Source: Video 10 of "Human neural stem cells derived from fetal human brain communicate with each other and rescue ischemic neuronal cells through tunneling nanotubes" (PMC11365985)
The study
The authors grow non-immortalized human neural stem cells (hNSCs) from fetal brain and ask whether they communicate through tunneling nanotubes (long, thin, F-actin-containing membrane bridges between distant cells), and whether this matters for neuron-like cells after oxygen and glucose deprivation.

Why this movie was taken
The text cites Videos 8–10 together for a live co-culture of hNSCs with hNSCs in direct contact, untreated. Donor cells were stained with MitoTracker Deep Red, a mitochondrial dye that depends on membrane potential; acceptor cells were stained with the membrane dye DiO. The file has no caption of its own. Its first frame is a grey, phase-contrast-like image and its last is black apart from the clock, so which channels are shown, and which cells are donors or acceptors, is unsure. Single panel; clock 00:00 to 35:00, units not printed, probably min:s (about 15 s per frame). No scale bar visible in these frames.

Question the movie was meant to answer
Where are the donor cells' stained mitochondria over time, and do any move between cells?

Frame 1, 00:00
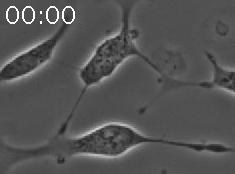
Human neural stem cells in this sparse culture reach one another through thin processes, and the experiment asks whether any of these carry mitochondria from cell to cell. Inside a cell, motors normally haul mitochondria along microtubules to where ATP and calcium buffering are needed. In other cell types, tunneling nanotubes, F-actin bridges with continuous membrane, can pass mitochondria to a neighbour. MitoTracker Deep Red loads into polarized donor mitochondria, so labelled organelles inside a DiO-stained acceptor would suggest transfer, but the dye can also pass alone, as it did from astrocytes to neurons in co-culture (PMC13030966).

This movie is phase contrast only, but the paper's Video 8 shows the dyes in the same field on the same clock. There the lower and left cells carry MitoTracker without DiO, so they are the likely donors, while the central and right-hand cells carry DiO and are the likely acceptors. Both acceptors already hold MitoTracker-labelled bodies, so some organelles or dye had moved before filming.

The cells look healthy and attached, phase-dark and granular, without rounding or blebbing. The central cell sends a straight, slender process to the lower cell's flattened part, ending in a dense swelling. In Video 8 this process is DiO-positive and holds a MitoTracker strand along its length. A second process runs through a thin, branched region to the right-hand cell. Neither image shows F-actin or an open channel.

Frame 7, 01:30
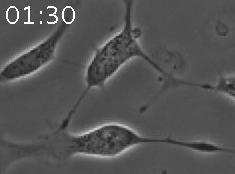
The cells are remodelling their edges while keeping their connections, as expected of motile progenitors. The central cell's lower end pulls in slightly while its thin process stays taut to the swelling beside the lower cell; small spikes, probably actin-rich filopodia or retraction fibres, appear on its margin. The right-hand cell steadily withdraws its upward-pointing protrusion, while the lower cell's flattened region thins and spreads, and the dark knob at its edge fades. In the lower cell's long process, two swellings become one within the first 15–45 s, probably because cytoplasm or packed organelles shifted along it.

The earlier note missed a very faint, straight thread between the left and central cells. It was already present at 00:00 and persists as the central cell moves. Its thinness makes it a better nanotube candidate than the thicker processes, but it could be a retraction fibre lying on the dish. In Video 8 it carries faint DiO and no detectable MitoTracker, so it is probably membrane of the central, acceptor cell and shows no mitochondria in transit. The MitoTracker strand stays in the taut process, reaching from the lower donor to the central acceptor.

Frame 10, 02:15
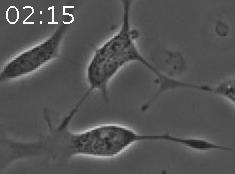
The cells have shifted from mostly withdrawing their edges to sending out new ones. One spike on the central cell's lower end, a stub at 01:30, lengthens into a tapering protrusion beside the taut process. Because it grows while the cell body stays almost still, it is active extension rather than the retraction fibre I allowed for earlier. The lower cell's flattened region also raises a slender finger, clear by 02:00, and becomes denser and more spread. Actin polymerization probably drives both, but neither finger reaches another cell. These shapes can be followed smoothly from one frame to the next, which fits a min:s clock better than h:min.

The swelling on the taut process is drawn out into a spindle meeting the flattened region, as if its contents spread or its tip flattened. Inside the process, labelled material shifts too: in Video 8 a bright MitoTracker spot gathers by 02:00–02:15 where the process joins the central acceptor, at the far end from the donor. It may be a mitochondrion arriving along the strand or part of the strand contracting. The process toward the right-hand cell widens at its branch point, probably a small lamella spreading. The faint left-to-central thread persists, barely visible.

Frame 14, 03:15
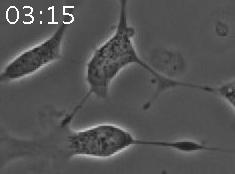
The cells are turning narrow spikes into broad, thin sheets, as expected when actin changes from parallel bundles to a branched network, often through Arp2/3. The central cell's tapering protrusion widens from its base by 02:45, fills the notch beside the taut process and ends shorter but much broader, probably as a small exploratory lamella. The lower cell's finger bends into a loop at 02:30–02:45, then gives way to a faint, ruffled veil as its flattened region thins.

In that cell's long process, the swelling compacts and travels toward the cell body while the process straightens. It moves farther than the cell body shifts, so this is probably retrograde movement of packed cytoplasm or organelles within one cell.

The spindle on the taut process gathers back into a dense knob, and Video 8 shows why it darkens. The MitoTracker strand thins in the middle at 02:45–03:15 and parts into a short rod in the knob, at the donor's edge, and a spot at the central acceptor's end. The acceptor's share may be a divided mitochondrion, but its donor origin isn't shown, because the strand was already in the process at the start. The faint left-to-central thread remains partly visible.

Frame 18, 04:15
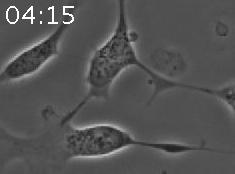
The cells keep redistributing packed cytoplasm within their own processes. In the lower cell, the swelling moves steadily toward the cell body and stretches into a long spindle, thickening the stretch ahead of it, while a small spike nearby stays where it was. Motors or actomyosin squeezing could move the contents; the spike may mark an anchored process or simply lie on the dish.

The central cell's dense knob spreads into a more even, thicker shaft while its tip holds still. In Video 8 the MitoTracker rod inside it lengthens by 04:15 from the donor's edge toward the central acceptor, while the labelled spot at the acceptor's end changes shape. The material is therefore extending in the donor-to-acceptor direction, though still within the acceptor's DiO-positive process. On the process toward the right-hand cell, the side branch pulls in its dense tip by 03:45, leaving a thin finger. That tip is MitoTracker-positive and joins a long labelled organelle in the central cell's own process, a movement within one acceptor.

The lower cell's veil resolves into a looping edge, then curls up by 04:15, probably a ruffle that failed to adhere. The left cell's corner pulls in and smooths, then sharpens again at 04:15 opposite the faint thread.

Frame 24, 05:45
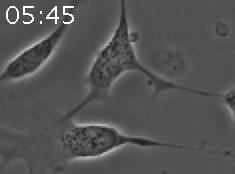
The lower cell now looks like a migrating cell recovering cytoplasm from its rear. Its body shifts toward its flattened, probably leading, region, while the swelling in the opposite process travels several times farther, shrinks and begins merging with the narrow neck of the cell body. Its contents drain inward, probably by actomyosin contraction, motors or both. A second, smaller knob appears farther out on this process at 05:15 and then barely moves. It may be another packet from beyond the field, and its source is unknown.

The curled ruffle sinks into a faint sheet by 05:00, consistent with recycling or renewed spreading. The central cell's process toward the lower cell pales and its tip thins. In Video 8 the MitoTracker rod stays in the donor-side half of this process, while the spot at the acceptor's end now lies at the base of the central cell's new sheet. The two labelled bodies remain separate in this interval. The right-hand cell backs away, stretching its link with the central cell thin without breaking it. Both carry DiO, so this link cannot report donor-to-acceptor transfer.

The left cell's corner smooths and reappears repeatedly, giving no firm sign of tension on the faint thread.

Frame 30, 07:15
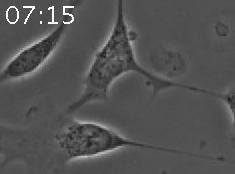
Labelled material bridges the central cell's arm: in Video 8 the MitoTracker rod advances from the lower donor's edge, meets the spot in the central acceptor by 06:45 and forms one continuous band to about 07:00, its donor-side end drawn clear of the lower cell. By 07:15 the band is separating again, leaving a larger spot in the acceptor. This could be mitochondrial contact, fusion or exchange inside the acceptor's own arm; the open channel into the donor is not shown. In this movie the arm broadens and pulls back its tip at the same time.

The lower cell completes the inward draining of its rear process while its front advances. The swelling merges with the neck by about 06:15–06:30, leaving a tapered cone and a thin, straight trailing process, while granular organelles push into the flattened region. The process swings away from the small spike, which stays on the dish and is probably debris or a remnant. The outer knob now shifts inward too, so the whole process may be shortening. The flattened region pushes out a faint arc by 06:30, whose edge condenses into a dark curl, probably an actin ruffle folding back.

On the link between the two DiO-stained cells, a small thickening moves steadily toward the central cell, probably within that cell's own process.

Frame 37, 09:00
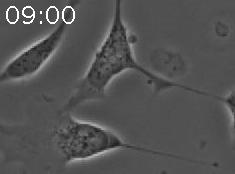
The central acceptor keeps a brighter labelled spot after the contact along its arm. In Video 8 it separates fully from the rod by 07:30 and stays in the cell, about one and a half times as bright as before they met, while the rod shrinks back to the arm's donor-side end. That fits part of the labelled material joining the acceptor's spot, though focus or dye exchange could contribute.

The central cell is rebuilding this arm as a lamella: its lower end pales and broadens into a thin sheet, as if branched actin growth spreads it while organelles stay in the thicker body. Meanwhile the lower cell's upper front corner advances toward this sheet until their faint margins nearly meet. At the lower cell's rear, the cone shortens against the nucleus while the trailing process thins, swings sideways and draws its outer knob slowly inward, continuing the rear retraction. In the flattened region the dark curl sinks away by about 07:45, and another forms nearer the central cell by 08:45–09:00, so ruffling recurs at new sites.

On the link to the right-hand cell, the small thickening keeps moving inward but stretches and fades along the strand by about 08:30, short of the branched region. It matches faint DiO more than MitoTracker; a labelled dot lags behind it.

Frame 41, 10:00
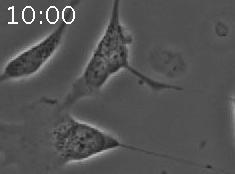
The link between the central and right-hand cells gives way, and the recoil shows it had been carrying tension. It stays intact through 09:45. By 10:00 the central cell keeps a shortened process with a tapered tip and a faint trailing thread, while the right-hand cell's attachment corner has snapped back almost out of view. The central cell's flank and branched region spring inward, carrying along small adherent particles. The stored pull probably came from actomyosin contraction in both cells, raised as the right-hand cell backed away.

Most of the visible strand goes with the central cell. In Video 8 a long MitoTracker-labelled organelle in this process stretches toward the link from 09:15 and recoils with it, while a faint labelled dot stays on the dish along the old path. Adhesion failure between separate membranes and rupture of a continuous tube could look the same here, so the break doesn't settle whether this was a nanotube. Because both cells are DiO-stained, it couldn't show donor-to-acceptor transfer either.

Meanwhile the lower cell's front ruffle condenses into a dense curl, and its rear knob continues inward. The labelled spot from the arm remains inside the central cell.

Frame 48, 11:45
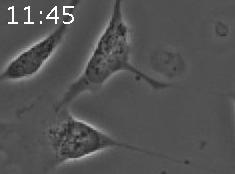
After losing its right-hand link, the central cell takes the broken process back slowly and builds up its arm toward the lower cell. The stump shortens gradually, unlike the abrupt recoil, and its base broadens into a thin web on the flank, probably as its membrane and cytoplasm are reabsorbed. The knob on the opposite end of that flank draws in and lies almost flush with the body by 11:45.

The pale arm toward the lower cell becomes darker, narrower and pointed, and a small dark granule sits at its base from 10:15. This granule lies within the MitoTracker spot seen in Video 8, so it is probably a labelled mitochondrion or cluster held inside the acceptor. Cytoplasm and organelles are probably moving into the former sheet, perhaps as released tension lets the cell repolarize that way. The arm's tip ends beside the lower cell's front corner, where a short labelled rod runs from the donor's edge into the tip, with an open connection unresolved.

The lower cell's curl fades by 10:30, and a faint wavy ruffle then appears farther forward. Its rear knob keeps travelling inward while the cone pales and flattens, continuing rear retraction.

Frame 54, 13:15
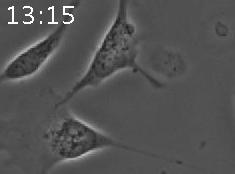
The central cell is moving its bulk away from the lower cell, so its arm in that direction now looks like an anchored, stretching tail. The arm's tip hardly moves while the cell body shifts toward the broken-link side, and the broad arm narrows into a dark, tapered process, mostly after 12:15. This weakens my idea that the cell was repolarizing toward the lower cell; tip adhesion plus actomyosin contraction of the body probably explains it better. The knob on the opposite flank bulges out again as a rounded swelling, so its earlier flattening was temporary.

The broken process shortens as its tip retracts and its base advances, while the small granule beside it is carried to the flank, probably on the cell surface.

The lower cell's distant ruffle fades by about 12:30, its granular cytoplasm looks more compact, and its rear knob keeps moving inward. The arm ends short of this cell's visible granular body. In Video 8 the acceptor's labelled spot is carried away with its body, so that material is retained, while the separate rod stays behind at the arm's donor-side tip. Between them the arm holds DiO but little MitoTracker.

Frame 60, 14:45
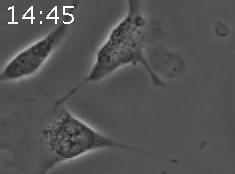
The central cell keeps hauling its body away from the lower cell, and by 14:00 its tapered arm has become a thin tether joined to a blunt body corner. The tip stays put while cytoplasm and organelles withdraw from its base, as expected of an adherent tail drained by actomyosin contraction. A slight thickening on the tether barely moves; in Video 8 it lies toward the leading end of the MitoTracker rod, which reaches from the lower donor's edge partway toward the acceptor. Cells elsewhere can form nanotubes by such dislodgement, in which touching cells move apart (PMC13237313), so this link could be one, though an ordinary retraction fibre would look equally slender.

The broken process has stopped retracting: its tip holds and broadens into a small foot while its base is carried away, slightly lengthening it. It has probably re-adhered. A faint sheet appears beside the rounded swelling from about 14:00, perhaps new lamellar protrusion on the advancing side.

The lower cell's granules spread into its front corner, which edges closer to the tether's tip, while its rear knob creeps inward. Whether the donor's cytoplasm is continuous with the tether remains unresolved.

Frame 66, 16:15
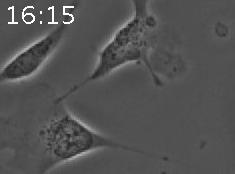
The central cell is advancing by spreading a thin sheet ahead of its body while its rear stays tethered. Its granular side moves outward until its border blurs into the pale sheet, and a short, dark ridge flashes there at 15:00, perhaps a brief ruffle. The opposite flank pulls in and becomes concave, as expected of actomyosin contraction. The rounded swelling travels with the body, and the broken process shortens against its fixed foot as the body approaches.

The rear tether's tip hardly moves. Its thickening shifts slightly toward the central cell by 15:00, then holds as a clearer bead. In Video 8 the bead sits at the leading end of the MitoTracker rod, so the labelled material edges in the donor-to-acceptor direction but hasn't reached the acceptor's body.

In the lower cell, a dark spot appears at 15:30 well beyond the granular front, then gives way to a faint arc by 16:15, probably a ruffle at its thin margin. That margin seems to reach around the tether's tip, and the donor's faint MitoTracker haze surrounds the tip too, making contact or overlap likelier than my earlier notes implied, though not an open channel. Its rear knob keeps moving inward.

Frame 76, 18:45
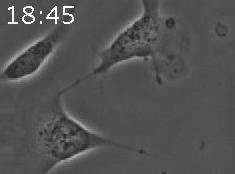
The central and lower cells now appear mechanically joined at the tether. The lower cell's front corner rises to meet the tether's tip by about 17:30, and its margin draws into a smooth, concave peak. The junction, nearly fixed until now, then shifts toward the central cell as that cell moves away, as expected if actomyosin tension passes through adherent membranes. This makes real contact likelier than simple overlap, but an adhesive junction would look the same as an open channel. The tether's bead keeps roughly its place, and in Video 8 the MitoTracker rod still spans from the junction to that bead, poised along the tether without entering the acceptor's body.

The central cell's granular cytoplasm keeps moving forward, leaving a pale rear scalloped between the tether and a small flank spike, probably two adhesion points. Its front sheet gains a second lobe with a faint edge by 18:15. The rounded swelling moves out over this sheet faster than the body, so it isn't simply riding with the body as I said earlier. It carries DiO, so it is more likely a surface bleb or membrane of this cell than debris.

The lower cell's rear knob moves inward markedly, continuing rear retraction as its front is held forward.

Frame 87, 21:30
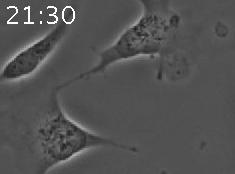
Labelled material starts travelling along the tether from the donor side toward the acceptor. In Video 8 the MitoTracker rod's leading end brightens at 20:15–20:45, then breaks away by 21:15 and advances with a smaller packet behind it, leaving a bright knot at the junction. The bead in this movie moves with the leading packet. Motor transport of mitochondria is one explanation; pulling of the tether's contents by the retreating cell is another, though the packets change their spacing from the junction while it holds. Passage across that junction is not itself seen.

The central cell is still feeding its cytoplasm forward. Its dark granules leave the rear and fill the front beside the rounded swelling, which the body now nearly catches up with. The emptied rear draws out into a long, pale cone that continues into the tether, as expected when a contracting body pulls on an anchored tail. The junction's peak drifts largely sideways to the tether as the lower cell's margin advances, so that cell's protrusion probably contributes. Its rear knob keeps moving inward.

The left cell, little changed until now, begins moving granular cytoplasm into its pale upper process by about 19:15–20:00, probably through organelle transport and cytoplasmic flow.

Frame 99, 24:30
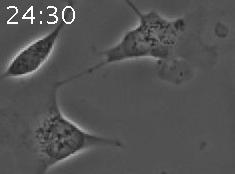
The labelled packets keep moving along the tether toward the central acceptor while the bright knot stays at the junction. In Video 8 both gain on the junction by more than half their starting distance from it, and the bead visible here lies with the pair. This is the right direction for delivery from the lower donor, although the packets may have been in the acceptor's tether before filming.

The central cell is also withdrawing its upper arm as well as its rear. The broad arm narrows steadily after about 22:30 to a thin strand, leaving concave edges between pointed corners, as expected where contractile cortex is strung between adhesions. Its rear cone collapses into a blunt corner by 23:00, lengthening the tether. The junction with the lower cell holds and shifts only slightly.

The broken process's foot disappears by about 24:15 beside an unlabelled round patch present from the start, probably retracted or absorbed. The rounded swelling becomes a dense front corner, favouring part of the cell over attached debris, and a faint arc farther forward suggests new protrusion.

The left cell's upper process thins and its lower end pulls in, while a brighter halo suggests a thicker body. Contraction from both ends now seems a better explanation than my idea of cytoplasm filling that process. The lower cell's rear keeps shortening.

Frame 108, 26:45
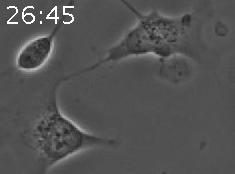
The left cell is rounding up: its two tapered ends draw toward each other, turning the spindle into a compact oval with a bright phase halo, which suggests a thicker body. By about 25:15 its lower process has thinned to a barely visible trace, while the upper one survives as a slender strand. Because both ends shorten around a nearly stationary body, this looks more like weakened adhesion with cortical actomyosin contraction than migration. Entry into mitosis is a good possibility, since dividing neural progenitors often keep a thin process, but no chromosomes or cleavage are seen. The smooth, unblebbed outline gives no clear sign of apoptosis, and plain detachment remains possible.

The tether and its junction with the lower cell hold. The tether's bead flattens into a short thickening nearer the central cell's cone. In Video 8 the leading MitoTracker packet reaches the edge of that cone by about 26:00, with the second packet behind it on the tether, so labelled material arrives at the acceptor's body. The knot at the donor's junction remains. The central cell's front corners darken and its upper one pushes outward, continuing its advance, while the lower cell's rear process shortens further.

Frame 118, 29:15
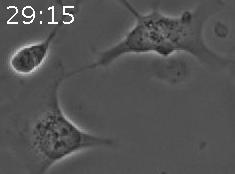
The central acceptor takes up the labelled packets into its tail. Its cone reverses its retreat and extends back along the tether toward the lower cell, overtaking most of the thickening, and in Video 8 both MitoTracker packets lie in or at the tip of the DiO-positive cone by 29:15. They reach it partly by travelling and partly because the cone spreads over them. The junction holds as the strand thins, while its labelled knot dims for an unknown reason.

The left cell, still rounded and bright-edged, is no longer a simple oval. A pale stripe appears across its body by 28:45, and at 29:15 one flank flattens or dips slightly while the body shifts away from its surviving process, drawing the neck into a thicker cone. Separating chromatin or the start of a cleavage furrow could produce this, which modestly favours mitosis, but a surface fold or uneven contraction could look the same, and no division is seen.

From about 27:15 the lower cell's thin margin seems to raise a faint finger past the junction toward the left cell, probably an actin-driven protrusion between two donors. The central cell's front spreads into a broader sheet curving around a small rounded object.

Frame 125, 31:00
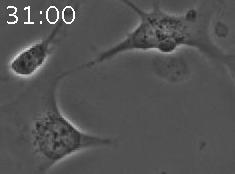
The left cell now looks more like a contracted cell starting to spread again than one about to divide. Its pale stripe breaks up into scattered granules and no furrow deepens, weakening my modest preference for mitosis. The body becomes wedge-shaped, and from about 30:30 faint short projections appear beside the neck of its surviving process, probably actin-driven protrusions or small blebs. A mitotic cell still can't be excluded without a chromosome marker.

The central cell resumes moving forward: its granules shift toward the front, and its thin sheet presses farther around the small rounded object. Its rear cone narrows into a dark, slender tail, as expected of contraction behind an advancing body. A small thickening shows again on the tether just beyond the tail. In Video 8 faint MitoTracker label remains within this tail and a labelled knot persists at the donor's junction, with no new packet seen between them. The pointed lower corner rounds into a dense swelling by 29:45, separate from the earlier rounded swelling, which still forms the upper front corner.

The lower cell's faint finger disappears by about 30:00, so it was a transient probe, while its junction with the tether holds.

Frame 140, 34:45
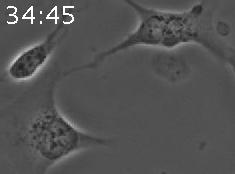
The left cell is re-spreading rather than dividing: its wedge lengthens into a smooth teardrop with no furrow. The short projections beside its neck give way to a faint second strand along the surviving process, with a pale web between them by 33:30–34:45, probably a lamella rebuilding adhesion. Temporary contraction now explains its rounding better than mitosis.

The central cell keeps its tail under tension. The tail thins and the tether's thickening settles into a slight bend, a DiO-positive node. In Video 8 a labelled spot stays in the acceptor's tail just inside this bend and the knot stays at the junction, so material is held at both ends rather than passing between them now. The cell's lower swelling flattens into the body, most clearly by 34:45, and its upper knob becomes a drawn-out corner, so both probably belong to the cell.

The lower cell's granules spread forward as its rear process thins. Its peaked margin at the tether becomes fainter and rounder between 34:00 and 34:45, suggesting the contact is loosening, though no clean break is seen. Labelled packets moved from the donor's side into the acceptor during the movie, but no frame resolves one leaving the donor's own cytoplasm, so whole-mitochondrion transfer is suggested, not proved.

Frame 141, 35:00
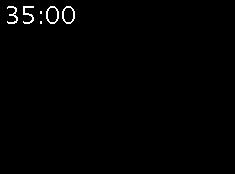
The cells' state at 35:00 is unknown, because this last frame holds no image apart from the clock. Living cells could not all vanish together with their background in one interval, and the dye videos of this field are blank at the same moment, so this is probably an unfilled final frame. It says nothing about death, detachment or mitochondrial depolarization.

The last evidence is therefore 34:45, when the left cell was a smooth teardrop on its surviving process and the central cell's tether still reached the lower cell's faint margin. Whether that contact was really loosening, as I suggested, can't be followed up. The movie shows cells making, stretching and breaking thin links as they migrate, with at least one tether formed by retraction. By itself it can't show where donor mitochondria were. Matched with Video 8, its tether bead marks MitoTracker-labelled material that travelled toward the acceptor.

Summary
Human neural stem cells here behave as motile cells that keep remaking their connections. They protrude thin sheets, probably by actin polymerization, and haul in their rears, probably by actomyosin contraction, while adhesions hold some processes in place. From 00:00 to 09:00 the lower cell drains a swelling from its rear process into its body and moves its granules forward. The link between the central and right-hand cells stretches, then parts between 09:45 and 10:00 and recoils, so it was under tension. From about 12:15 the central cell moves away from the lower cell, and its broad arm is drawn into a thin tether by 14:00. The lower cell's margin meets the tether's tip by about 17:30, and the junction persists, perhaps loosening, to 34:45. A bead on the tether moves toward the central cell, mainly from about 20:15 to 26:45. Meanwhile the central cell spreads a front sheet and thins its upper arm. The left cell contracts to a bright-edged oval by 26:45, then lengthens again by 34:45 without dividing. The 35:00 frame is blank.

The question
This phase-contrast movie can't answer it alone, but the paper's Video 8 shows the dyes in the same field and on the same clock. The lower and left cells are MitoTracker-only, so likely donors; the central and right-hand cells carry DiO, so likely acceptors. Their broken link therefore says nothing about transfer. The acceptors already hold labelled bodies at 00:00. Two movements then run from the donor's side toward the central acceptor. A labelled rod in their shared process meets a spot in the acceptor at 06:45–07:00, and after separating the spot is about one and a half times as bright. From about 20:15 two packets leave the rod, travel along the tether with the bead and lie in the acceptor's cone by 29:15. This suggests delivery of labelled material. It doesn't prove mitochondrial transfer: the rod was already in the DiO-positive process at the start, donors are too bright to resolve single mitochondria, no crossing of the junction is resolved, and MitoTracker dyes can move between cells without mitochondria (PMC13030966, PMC10917768).

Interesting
First, a thin intercellular tether can form from a broad arm as a cell migrates away (13:15 to 24:30), and it carries labelled packets. Its formation by retraction is clear; whether it is an open nanotube is unknown. Cell dislodgement is a recognized route to nanotubes (PMC13237313). Live F-actin imaging, photoactivated cytoplasmic protein and electron microscopy of the junction could test this, with a genetically encoded mitochondrial marker in donors to exclude dye leakage.

Second, dense packets move inward along processes as these shorten, notably in the lower cell (03:15 to 07:15). The movement is clear, its cause is not: motor transport, contractile squeezing or process shortening could each contribute, in the tether too. Labelled mitochondria and microtubules, with dynein or myosin II inhibited separately, could distinguish them.

Third, the left cell rounds and re-spreads (24:30 to 34:45). Temporary contraction is more likely than mitosis, with moderate confidence, and the phase halo only suggests thickening. A chromatin marker, longer imaging and a RhoA activity reporter could test this. If common, such contraction might make or break links between cells.

